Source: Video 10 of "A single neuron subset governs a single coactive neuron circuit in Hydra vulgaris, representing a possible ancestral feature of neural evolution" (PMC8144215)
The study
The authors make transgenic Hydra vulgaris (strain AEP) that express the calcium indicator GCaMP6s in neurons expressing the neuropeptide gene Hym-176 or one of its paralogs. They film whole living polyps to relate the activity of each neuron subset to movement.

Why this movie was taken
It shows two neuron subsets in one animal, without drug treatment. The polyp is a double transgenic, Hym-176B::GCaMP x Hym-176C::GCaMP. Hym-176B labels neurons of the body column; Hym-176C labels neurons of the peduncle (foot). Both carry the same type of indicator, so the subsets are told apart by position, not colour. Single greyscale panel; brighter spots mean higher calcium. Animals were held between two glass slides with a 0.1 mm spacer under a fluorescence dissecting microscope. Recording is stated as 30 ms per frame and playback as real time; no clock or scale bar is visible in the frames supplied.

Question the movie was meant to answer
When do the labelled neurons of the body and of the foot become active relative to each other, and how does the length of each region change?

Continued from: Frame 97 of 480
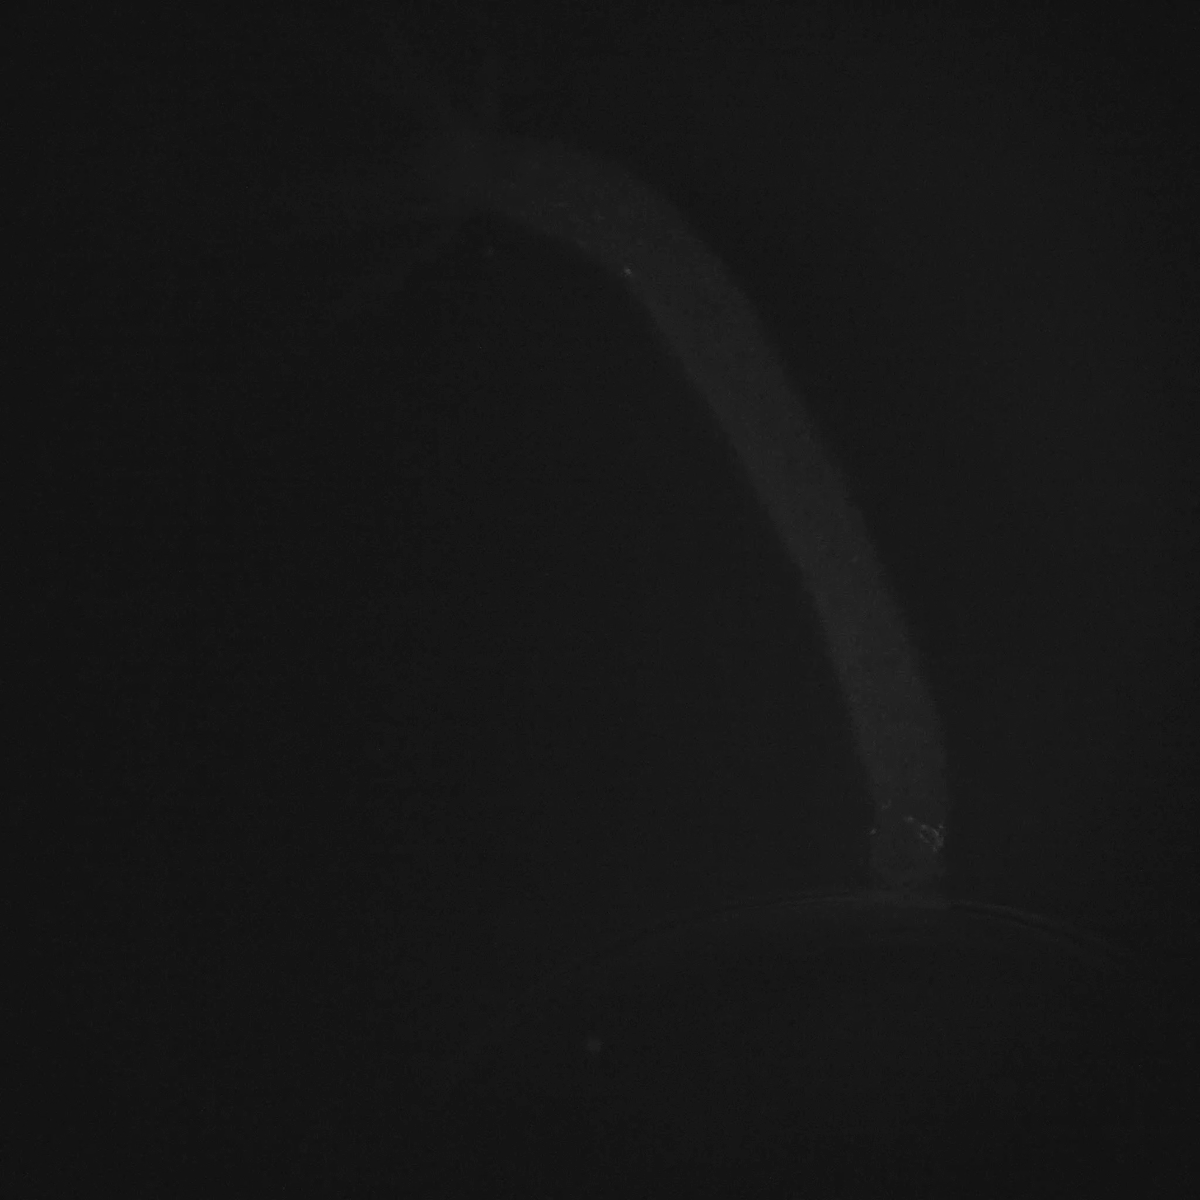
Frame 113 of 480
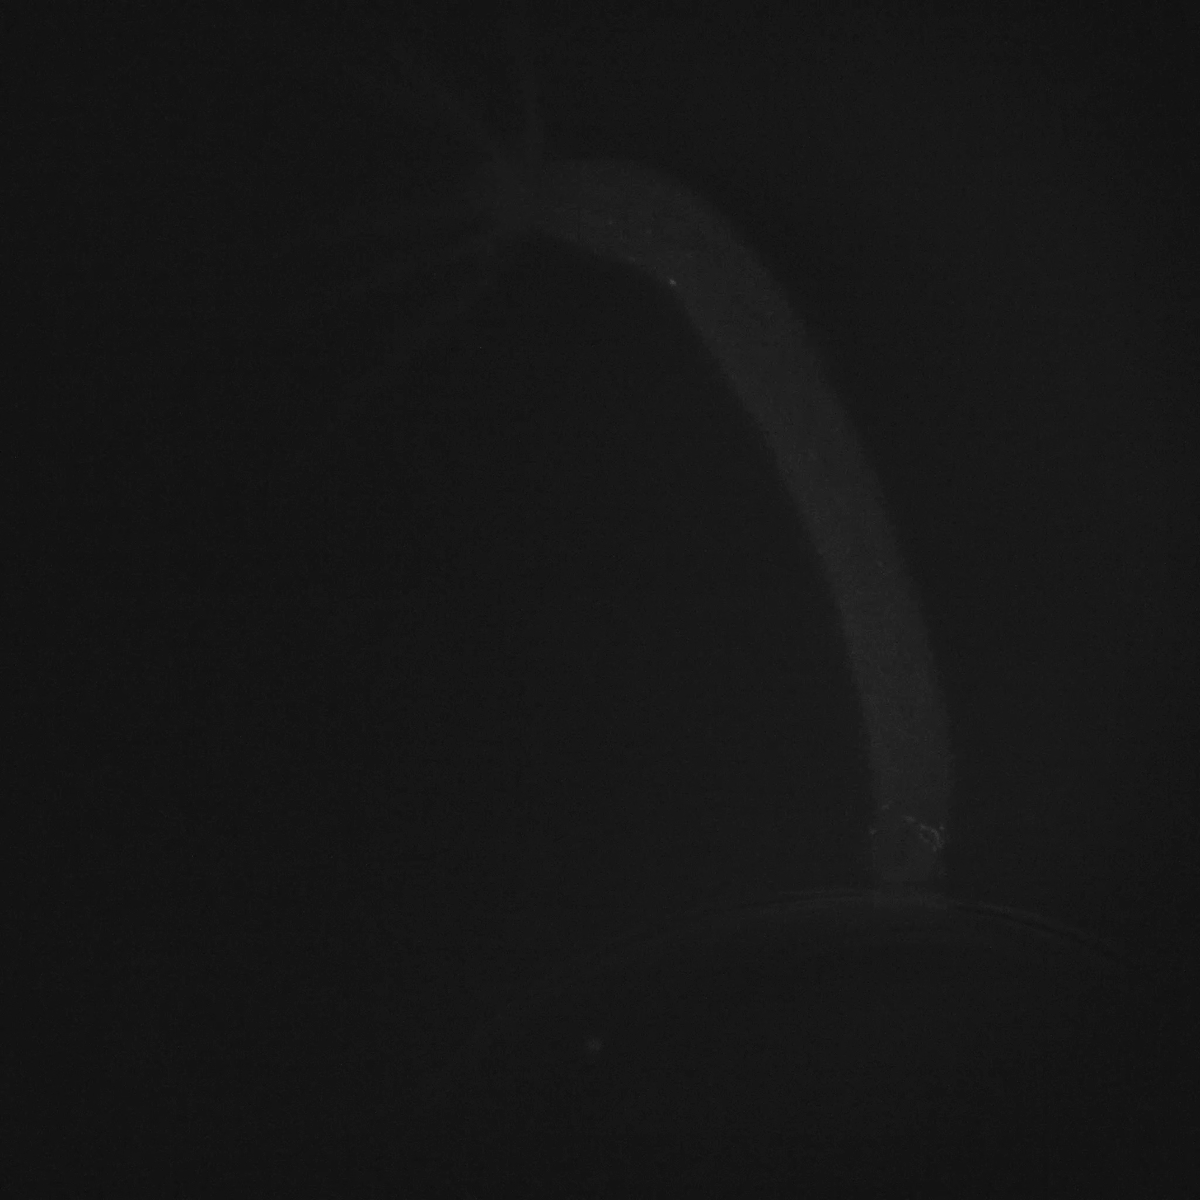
The polyp continues its slow, bend-associated shortening without recruiting the labelled column neurons. Over this roughly 0.48 s, the upper-body spot comes another 4% closer to the foot, about 16% in all over 2.3 s, while the column swings another 3° and stays hooked below the head. This smooth, nearly constant rate argues against a sudden synchronous contraction pulse. It fits sustained, uneven tension in longitudinal muscle, although elastic recoil or drift could contribute, and increasing curvature still accounts for some of the approach.

The Hym-176C neurons on one flank of the peduncle remain lit, while a cell on the opposite flank dims. No new rise is apparent, so the signal probably reflects fading calcium, perhaps with a little residual firing. The cluster keeps its distance from the base, so the peduncle itself is not visibly shortening. Several extended tentacles now fan more clearly from the free end, confirming it as the head. The few weak points there still form no coordinated Hym-176B burst.

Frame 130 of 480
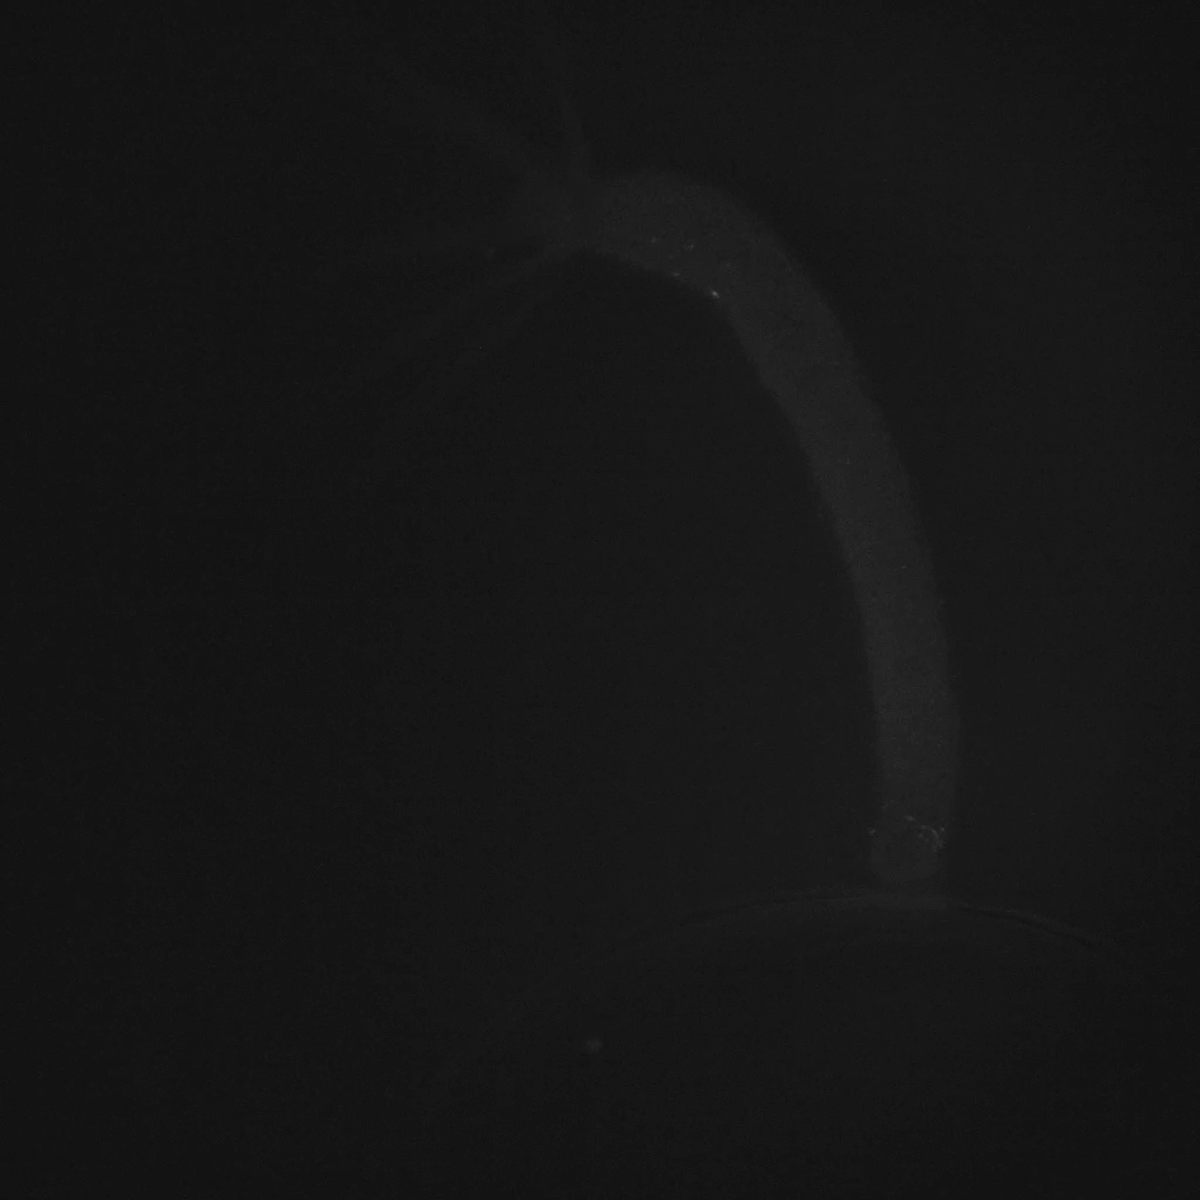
The labelled cells of the upper column below the head become easier to see, but without the abrupt rise of a burst, and the rest of the labelled column stays quiet. The long-tracked bright cell gains several faint neighbours on the concave side; they emerge gradually across this roughly 0.5 s interval, and the tracked cell brightens along with them. The diffuse glow of the surrounding wall has been rising too as the upper body swings toward the better-lit part of the field, so much of the change is probably better illumination and focus. The cells are probably Hym-176B neurons, and a slow or low-level calcium rise in them cannot be excluded. Nothing spreads down the column, so there is no synchronous burst.

The bright cell comes another 4% closer to the foot, nearly 20% in all, and the column swings another 3°. The body keeps shortening at close to its earlier pace, so the newly visible cells cannot have started the movement and have not sped it up. The peduncle Hym-176C neurons keep a residual signal on both flanks, with no clear new rise, and the cluster keeps its distance from the base, so the foot region still holds its length.

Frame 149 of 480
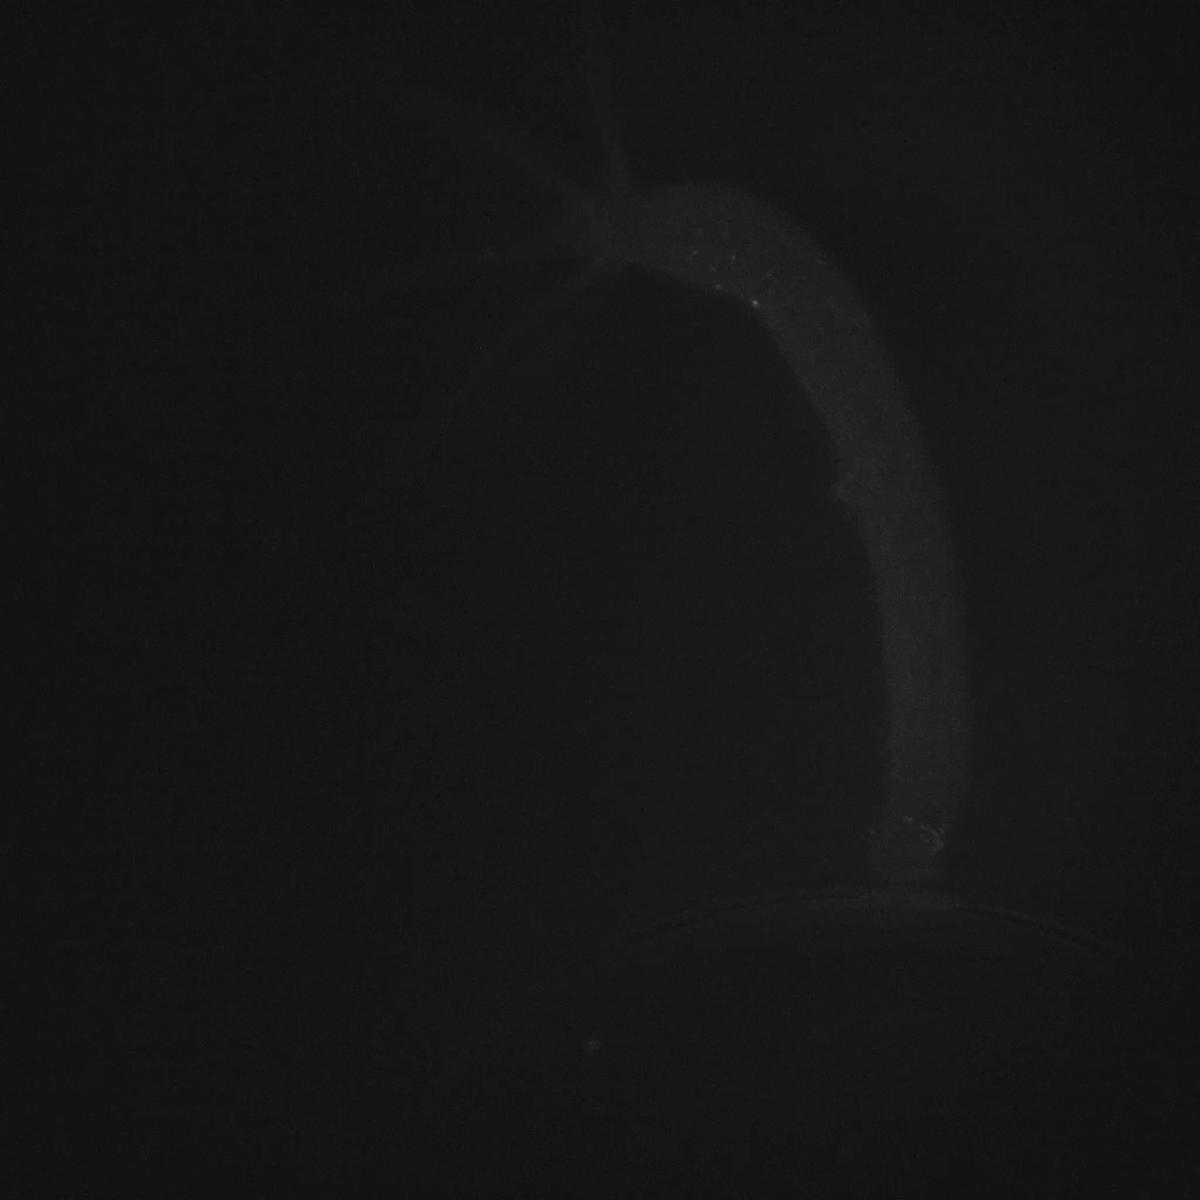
The column keeps bending and shortening slowly without a synchronous burst in either labelled subset. Over this roughly 0.57 s, the tracked upper-body cell comes another 3% closer to the foot, nearly 23% in all, and the column swings about 3°. This slightly slower pace still fits low, sustained tension in longitudinal muscle. The column also shortens by 2–3% along its axis and is thicker than at the start of the swing, so most of the approach is true shortening and bending contributes the rest.

The sparse cells below the head, probably Hym-176B neurons, keep the same arrangement as the wall carries them along. Their faint signals vary without recruiting cells farther down the column, so they look like weakly active or merely calcium-independent dim cells rather than the start of a burst.

An apparent bulge on the concave flank at mid-column is not part of the body wall: it is the stationary particle the column passed over earlier, now being uncovered as the column moves off it.

The peduncle Hym-176C neurons retain a faint signal with no new rise, and the peduncle holds its length.

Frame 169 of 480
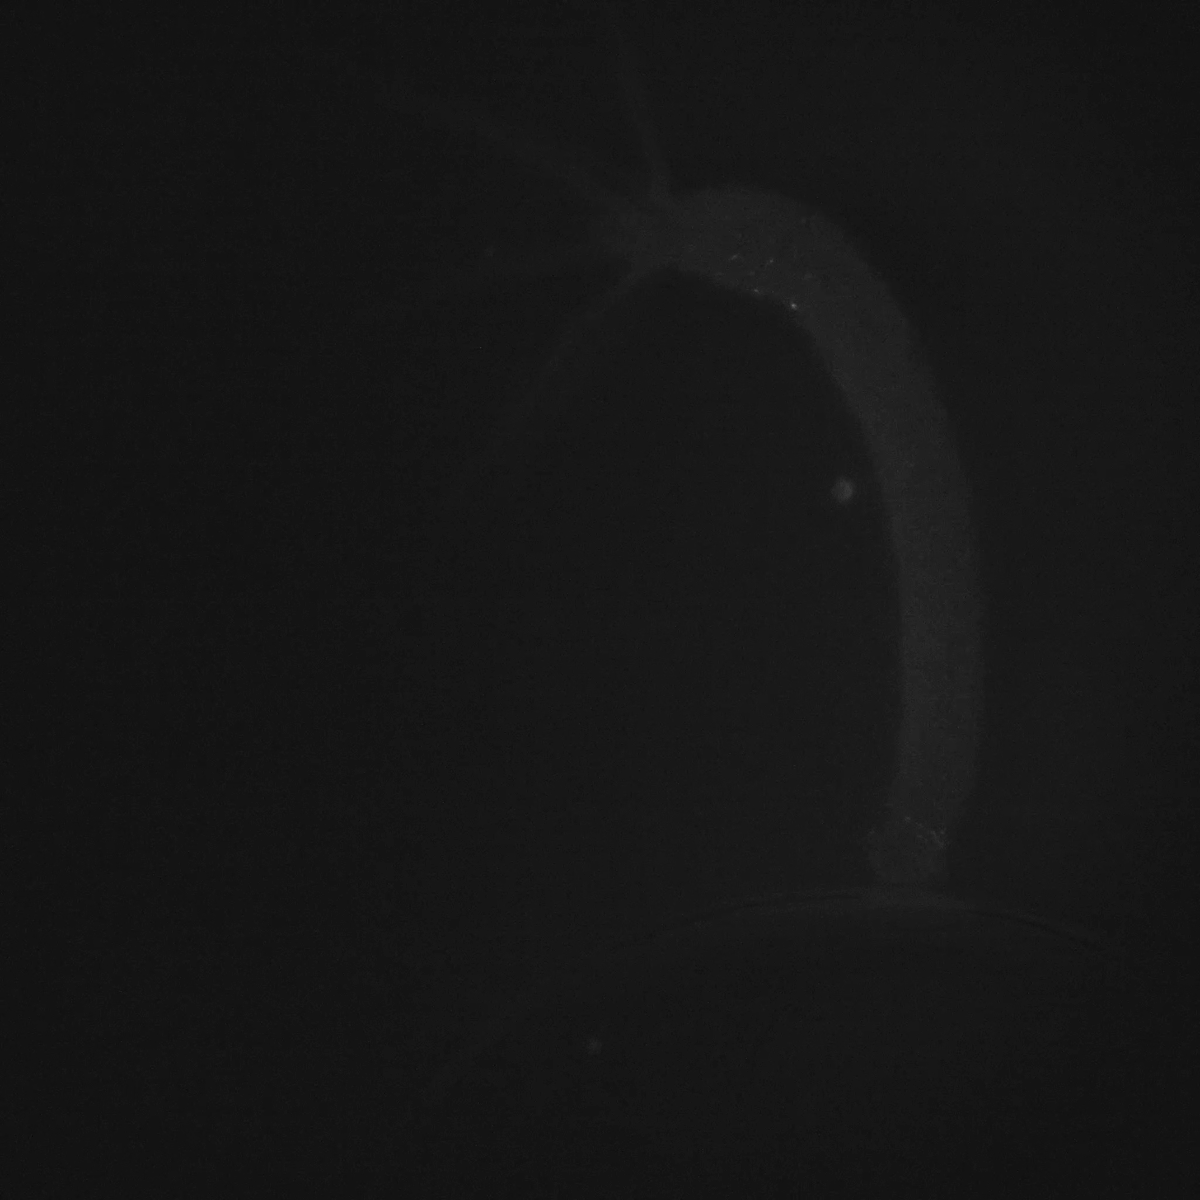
The polyp's approach to the foot is slowing while its sideways swing continues, so this phase is now mostly bending. Over roughly 0.6 s the tracked upper-body cell comes only about 2% closer to the foot, against 3–4% in earlier intervals, yet the column swings another 3–4°. Along its axis the column shortens by only about 1%. Little new shortening force seems to be developing; residual uneven longitudinal muscle tension, elastic recoil or drift could each sustain the swing.

The Hym-176C neurons in the peduncle dim further, leaving a faint remnant on one flank. Without a new rise, this strengthens the case for calcium clearing after the early activity, although rotation may hide some cells. The slow shortening thus dies away as the foot signal does, a parallel that does not show cause. The peduncle holds its length. The sparse, probably Hym-176B cells below the head keep their arrangement and recruit no others.

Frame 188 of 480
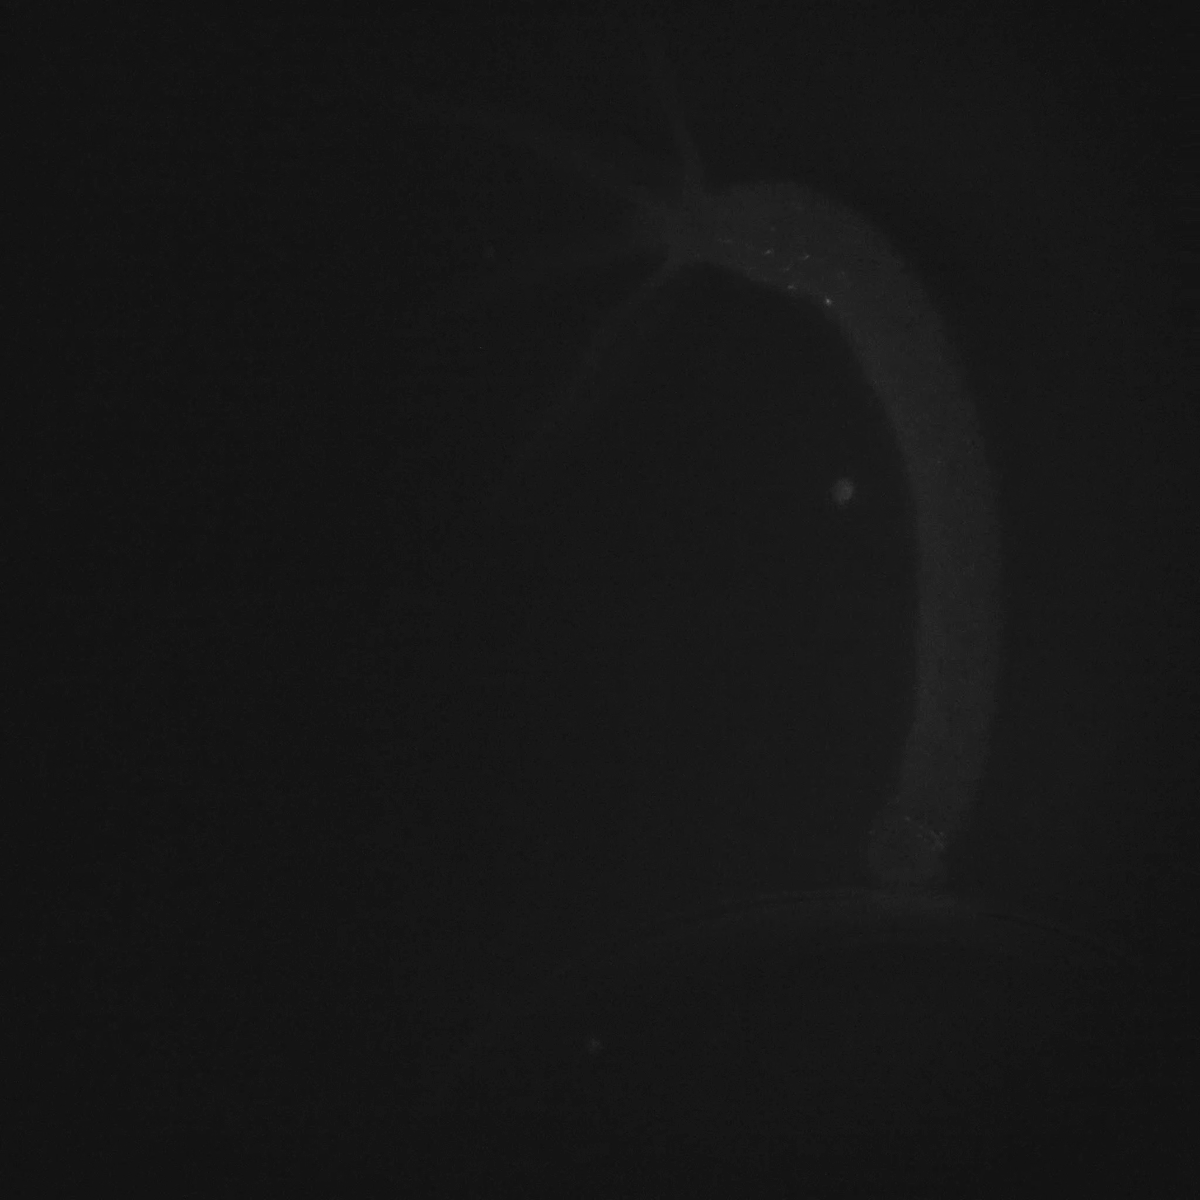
The polyp has stopped drawing in and now only swings, so muscle tension is no longer producing visible net shortening. Over roughly 0.57 s the tracked upper-body cell stays the same distance from the foot, within measurement error, while the column sweeps steadily by another 3–4°. The lower column tilts over a peduncle whose cells stay nearly fixed, which places much of the flexion just above the foot. Slight differences in longitudinal muscle tension between flanks could do this, but elastic recoil or drift of the anchored body would look similar. The head is carried along with little rotation of its own.

The Hym-176C neurons keep a faint residual signal on the peduncle, which neither rises nor shortens. The probable Hym-176B cells below the head stand out slightly better at the end, but within their frame-to-frame flicker, and no cells farther down join them. The swing therefore continues without a detectable burst in either labelled subset.

